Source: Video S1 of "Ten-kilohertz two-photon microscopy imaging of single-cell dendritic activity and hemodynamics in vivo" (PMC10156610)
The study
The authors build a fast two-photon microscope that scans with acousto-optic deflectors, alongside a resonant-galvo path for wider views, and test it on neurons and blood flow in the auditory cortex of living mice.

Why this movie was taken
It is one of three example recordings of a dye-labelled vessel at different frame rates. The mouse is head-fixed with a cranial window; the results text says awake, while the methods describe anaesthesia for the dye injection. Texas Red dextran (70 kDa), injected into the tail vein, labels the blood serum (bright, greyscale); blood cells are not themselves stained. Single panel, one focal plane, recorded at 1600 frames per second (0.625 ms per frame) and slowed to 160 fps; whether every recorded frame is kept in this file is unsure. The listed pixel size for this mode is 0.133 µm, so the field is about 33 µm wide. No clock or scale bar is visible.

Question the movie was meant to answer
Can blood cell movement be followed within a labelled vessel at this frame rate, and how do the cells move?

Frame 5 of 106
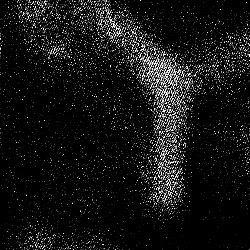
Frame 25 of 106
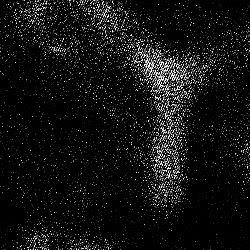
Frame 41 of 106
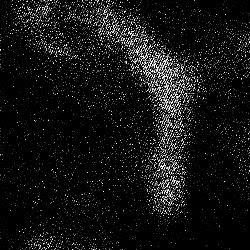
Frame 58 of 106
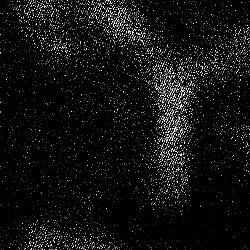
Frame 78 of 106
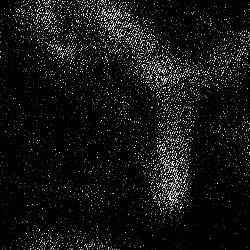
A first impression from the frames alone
The two outflow limbs seem to take turns carrying cells. Seen: around frames 34-41 the side branch is dye-poor while the oblique limb stays full of plasma. Around frames 58-66 this reverses: the oblique limb holds a dark gap and the branch is continuously bright. By about frame 70 the branch is dim again and the oblique limb is refilling. Known: red cells usually favour the faster daughter, which here is the side branch, so a train going mainly into the slower limb runs against the simple rule. Cells also raise the resistance of the tube they occupy, so models of capillary networks allow each cell to bias the route of the next. Inference: the junction may switch on a scale of about 10 ms through this feedback. The pattern is incomplete, because the train of frames 78-97 splits between both limbs and both limbs are partly dim at frame 106. Chance is a serious alternative with so few events.

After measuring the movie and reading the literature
Blood cells split unevenly at one capillary fork
At one fork in a mouse brain capillary, some groups of blood cells seem to go mainly into one branch and others into both, and two short recordings give no sign that the branches strictly take turns.

What this work cannot show comes first. The cells are unlabelled, only one fork is recorded, and slow switching in blocks would escape my tests (power 2-5%).

The capillary feeds two limbs, and blood cells appear as dark gaps in the dye. Kymographs show gaps rising through the trunk and leaving by either limb or both. The reader's pattern is there: in frames 34-41 the branch is dim (0.87) and the oblique limb bright (1.12); in 58-66 this reverses (1.24 and 0.69); by frame 70 it has swung back. It survives registration. Motion may exaggerate the branch's brightening, since reference patches brighten too.

The time scale is probably four times longer than supposed. Fig. S2a, in 2.5 ms steps, appears to show consecutive movie frames, and trunk speed then equals the published 1.35 mm/s. The swing takes about 60 ms.

Do the limbs take turns? Of 11 trunk events, 3 go to the branch only, 1 to the oblique limb only, 2 to both, 2 to neither, and 3 are unclear. The one-sided order is branch, branch, branch, oblique: one switch in three. In SD002, a second recording of the same fork, 9 of 30 are one-sided, 7 go to both, 3 to neither and 11 are unclear, with 5 switches in 8. One event's route does not predict the next (serial correlation -0.06 and -0.05). Strict alternation would give about -0.40 in SD002, and -0.05 lies outside its simulated range; the main movie alone is too short.

Is routing uneven at all? One-sided counts do not exceed those from unrelated traces, so they are not proof. The better evidence is that limbs barely correlate once arrivals are matched (0.06 and 0.18), whereas equal splitting with jitter and noise gives about 0.70, and no simulated run fell as low. Yet trunk-to-limb correlations are only 0.42-0.54, so cells off focus or changing speed could contribute, and SD002 shows just the root of the branch. I give irregular routing about 65%.

A weak tendency to avoid the occupied limb (-0.24 and -0.39) is marginal, depends on settings and comes from different limbs in the two movies. It is a lead. No feedback was shown, and which limb is faster is uncertain.

The source paper uses these movies for speed and shows them in Figs 4c and S2. Simulations already describe fluctuating routing and alternating cells, absent at most forks. What remains new is one live fork with both daughters seen together.

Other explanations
(a) Weak bias away from the occupied limb (about 12%). For: occupancy-routing correlation -0.24 (main) and -0.39 (SD002). Against: circular-shift p 0.19 and 0.057; main p 0.15-0.43 at every setting; sign flips to +0.30 in SD002 at one offset; halves 0.06/-0.53 and -0.17/-0.57; driven by the oblique limb in one movie and the branch root in the other. 18 settings tried, uncorrected.
(b) Slow switching in blocks, or weak alternation (about 8%). For: main movie order BBBO; routing autocorrelation dips at lags 12 and 33 (-0.40, -0.42). Against: SD002 shows no matching strong cycle. The event test has almost no power here.
(c) Strict alternation (about 3%). Against: SD002 serial correlation -0.05, 5 switches of 8.
(d) Mainly apparent routing: speed changes, cells off focus, junction overlap or motion (about 12%). For: reference patches vary 10-18%, two correlate 0.45 with the branch and brighten in 58-66 (1.15, 1.24); counts equal unrelated traces. Against: gaps travel, survive registration, and lag jitter does not bring equal splitting down to the data.

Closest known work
Nearest: PMC8917159 (passages opened). Cell-resolved simulation; partitioning fluctuates between regular and reverse in 0.1 s bins at most forks. Same: irregular routing over a similar time. Differs: simulated. PMC6750893 (passages opened): mouse cortex; simulated anticorrelated outflow is a 'direct consequence of the alternating distribution of RBCs', yet most forks lack it; its in vivo daughters were line-scanned consecutively. PMC5747476 (passages opened): zebrafish, each cell gives negative feedback on later cells entering the same vessel. Abstract openings only: PMC11480766, PMC13351919 (lingering), PMC7220926 (neutrophils enter alternate branches). Left as new: both daughters of one live cortical fork seen at once, in 11 + 30 events.

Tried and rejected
Same-frame limb correlation (-0.06; registered 0.07): uninformative. Branch window nearest the junction: matched r rises to 0.35-0.42 through overlap with the junction, a warning for SD002, where only the branch root is visible. Matched correlation alone cannot tell alternation from random or graded routing. Event labels alone do not exceed chance. Registration from tip and bottom patch: y estimates agree only moderately (r 0.59), used as a robustness check. Not run: labelled cells, limb speed over time, z-motion measurement, even-numbered frames of SD002.

